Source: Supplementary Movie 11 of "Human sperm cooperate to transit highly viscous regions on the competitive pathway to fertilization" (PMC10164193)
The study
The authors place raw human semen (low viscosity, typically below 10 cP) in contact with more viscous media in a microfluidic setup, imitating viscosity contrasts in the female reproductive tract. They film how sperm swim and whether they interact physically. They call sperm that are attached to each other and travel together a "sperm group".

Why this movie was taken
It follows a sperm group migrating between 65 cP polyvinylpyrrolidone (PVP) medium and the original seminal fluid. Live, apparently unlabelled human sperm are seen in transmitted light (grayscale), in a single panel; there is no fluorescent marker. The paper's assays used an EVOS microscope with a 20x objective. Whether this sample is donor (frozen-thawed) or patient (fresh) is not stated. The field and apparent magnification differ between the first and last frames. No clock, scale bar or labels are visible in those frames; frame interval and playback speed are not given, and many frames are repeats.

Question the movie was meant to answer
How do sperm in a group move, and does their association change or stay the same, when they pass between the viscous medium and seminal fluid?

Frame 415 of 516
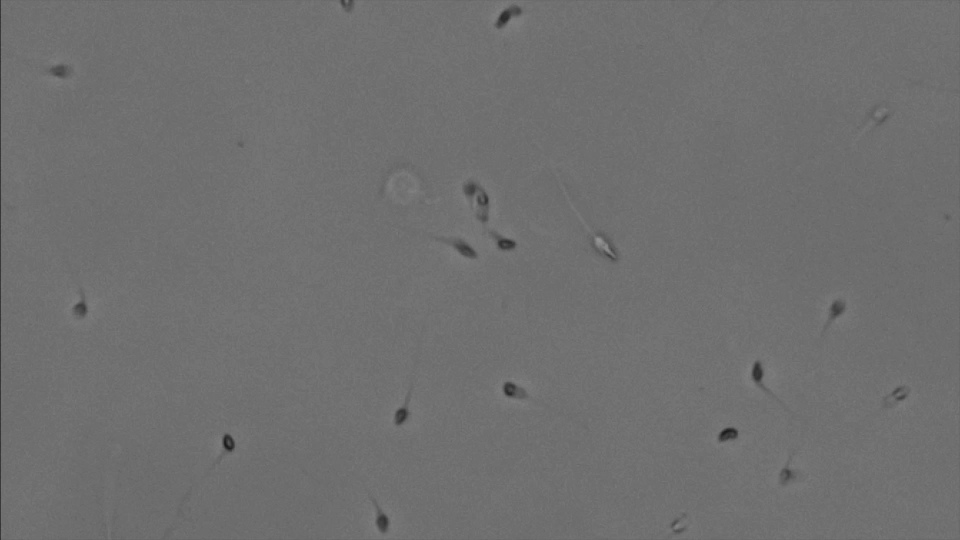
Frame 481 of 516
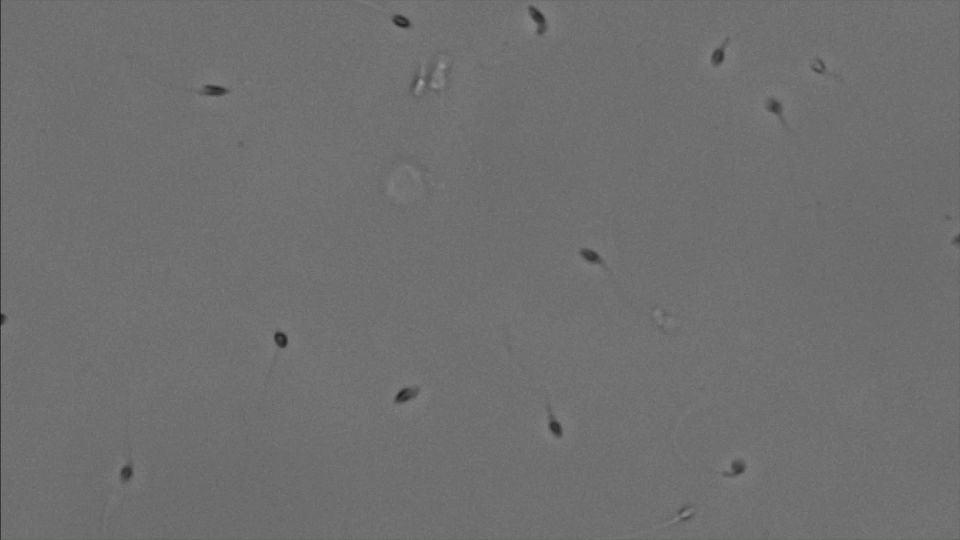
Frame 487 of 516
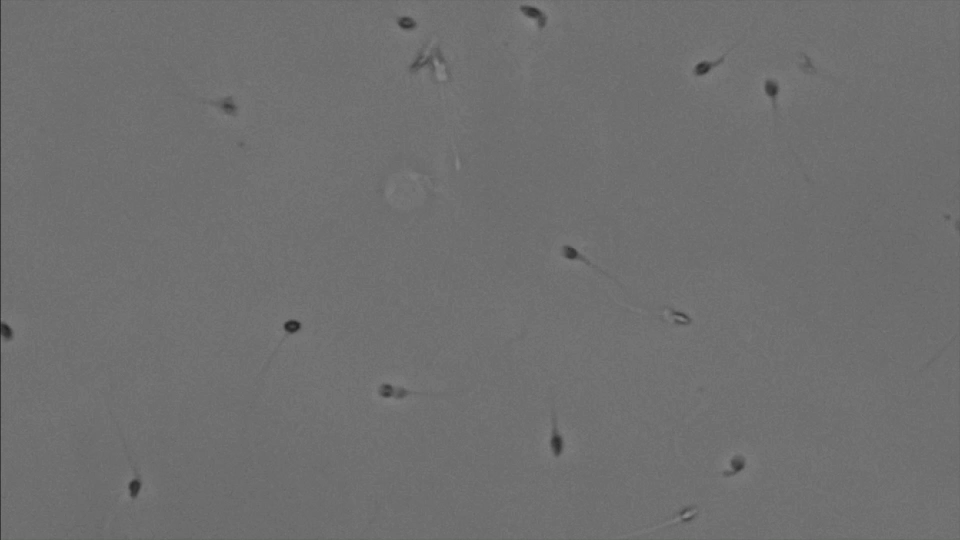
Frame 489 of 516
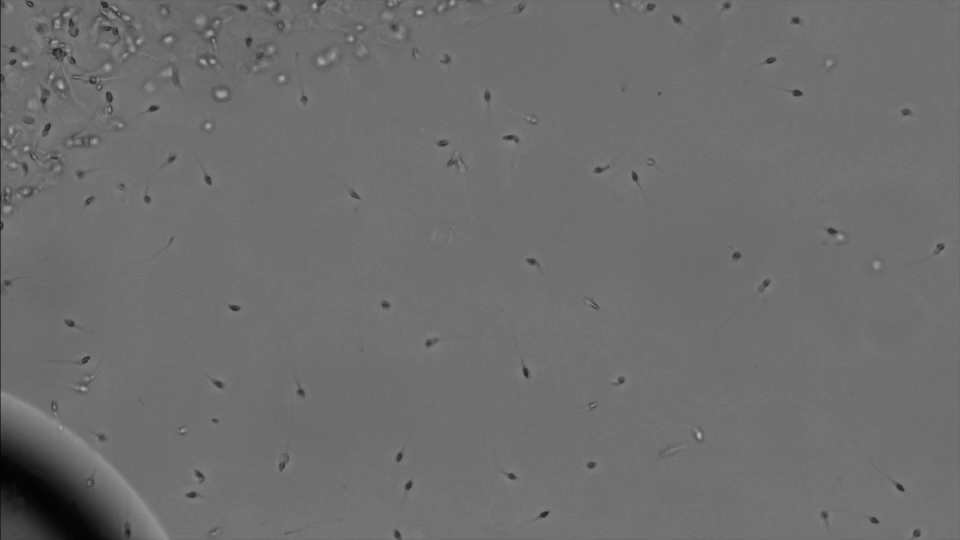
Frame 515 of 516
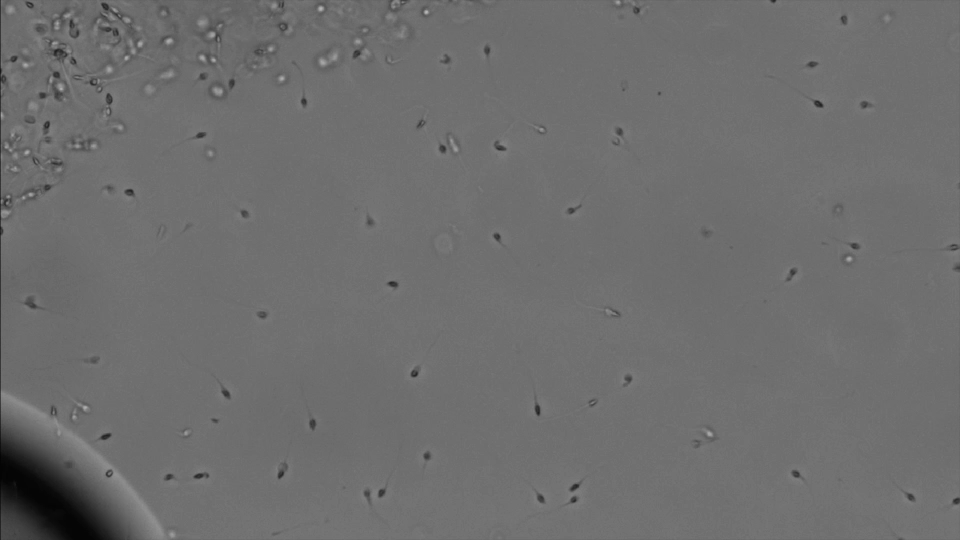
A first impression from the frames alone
The group outlasts the viscous swim, then disbands stepwise in the field captioned as seminal fluid. Seen: the pair stays joined through repeated rolls and collisions in the field captioned 65 cP. After motion resumes under the seminal fluid caption, the leader pulls away by about frame 431. The remaining partner and the bent sperm part after about frame 491. Known: thinner fluid generally permits wider head yaw and larger beat amplitude near the head, which would load a neck or head contact differently. Inference: the association may be conditionally stable, held in viscous fluid and shed in thin fluid, which would free sperm singly at a viscosity step. This is one group, with no visible interface and no matched group kept in PVP, so age of the bond or chance could explain it equally well.

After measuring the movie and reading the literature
Sperm pair separates near thinner seminal fluid
In one film, two human sperm that swam joined through thick fluid came apart in the part labelled as seminal fluid, which is what the authors say the film shows, although the film itself gives no sign that the fluid had become thinner there.

What could not be tested comes first. No group kept in uniform 65 cP medium for the same seconds is available, local viscosity is unmeasured, and viscosity is not separated from seminal composition. Two tests that could be run inside the film, neighbours' speed and the group's sideways movement, did not show a change.

What is seen: one group of one. Two human sperm, joined at the head region, swim and roll through the stretch captioned 65 cP and pick up a bent third sperm that hangs behind. After the frozen image ends at frame 387 they are still joined. At about 425-427 the leading cell slides ahead, and the head gap grows from about 20 px at 425 to about 110 px at 455. The remaining partner and the bent cell touch until about 495 and are apart by 503-505. The first reader's observation is right, with the first step slightly earlier. The second step follows a cut, with another sperm close by, so its identities are only probable.

The reader saw no interface, but the edge of a dense, cell-rich zone, presumably semen, is visible from frame 488, and the cells part outside it. Neighbouring sperm move at a median 2.51 px per frame against 2.60 in 65 cP, and the group at 2.03 against 2.17. Its sideways residual is 2.7 px against 2.0-2.1, with no larger steps. In Movie 12, neighbours do not speed up either (1.18 against 1.48, overlapping intervals). The frame interval is unknown and the gauge has no thin-fluid control, so these are cautions and not a refutation.

Across films, 3 of 3 followed groups described as disbanding do part (Movies 10, 11, 12) and 1 of 1 equal-viscosity group stays joined (Movie 9). The authors chose these films. Movie 8, described as a crossing into 15 cP without disbanding, could not be followed. The weight therefore rests on the paper's counts.

The paper says all this. Movie 11 is described as 'with disbanding'. The text reports that groups tend to disband in seminal fluid and proposes yaw in thinner fluid as the reason. Fig. 3a shows a group shedding members one after another, and Fig. 3b gives 82% disbanding into 1 cP, less at higher viscosity. Supplementary Fig. 2 shows that such interfaces spread over time, so a graded zone ahead of the visible edge is possible.

The yaw argument has a parallel in simulated human sperm clustering, while bull sperm bundling did not depend on viscosity. The separation is real and is the stated result of the film. Its cause in this group is inferred.

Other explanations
(a) Chance or age of the bond, about 22%: for - one group, and speed and yaw show no local change; against - the paper's counts by viscosity and text on 20 min stability, though no matched detachment rate is plotted. (b) Seminal fluid composition, about 8%: for - Movies 11 and 12 do not separate it from viscosity, and the authors admit composition may contribute; against - groups also part in thinner PVP and 50 cP MC. (c) Mechanical disturbance by the bent sperm or collisions, about 8%: for - the bent cell lies against the pair's rear at 406-422; against - the pair survived its arrival and earlier collisions. (d) Splice or overlap artefact, about 2% for step 1 (continuous unique frames, growing gap); higher for identities in step 2, which follows a cut.

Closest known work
Nearest: PMC10164193 (opened; source) - same observation, stepwise form and explanation, with counts; nothing substantive is left as new, only the caveat that this film shows no rise in speed or yaw. PMC6197292 (opened passages): simulated human sperm cluster more in viscous medium because yaw and pulling inhibit clustering in thin medium; same yaw argument, but hydrodynamic clustering, not attached heads parting. PMC9591104 (opened passages): bull sperm bundling not altered over 1.2-80 mPa s; different species, no viscosity step, a caution. PMC3316625 (opened passages): diving beetle conjugates, mechanism of dissociation called unknown. PMC5466690 and PMC9535079 (abstract openings only): bull sperm clusters depend on viscoelasticity; not attachment.

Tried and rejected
Held or repeated frames as the cause: rejected for step 1. Neighbours' speed as a viscosity gauge: no rise in Movie 11 or Movie 12; not decisive, because the frame interval is unknown and no known thin-fluid control was run. Group yaw: no clear rise; the 266-304 window is discarded because the tracker ended on the bent sperm's position, not the pair's; sampling is too sparse to resolve the beat. The wide-view speed (1.88 px/frame) is noisy. Fixed-debris drift template failed (scores 0.1-0.2); the ghost circle stays in place by eye. Movie 8 could not be followed.

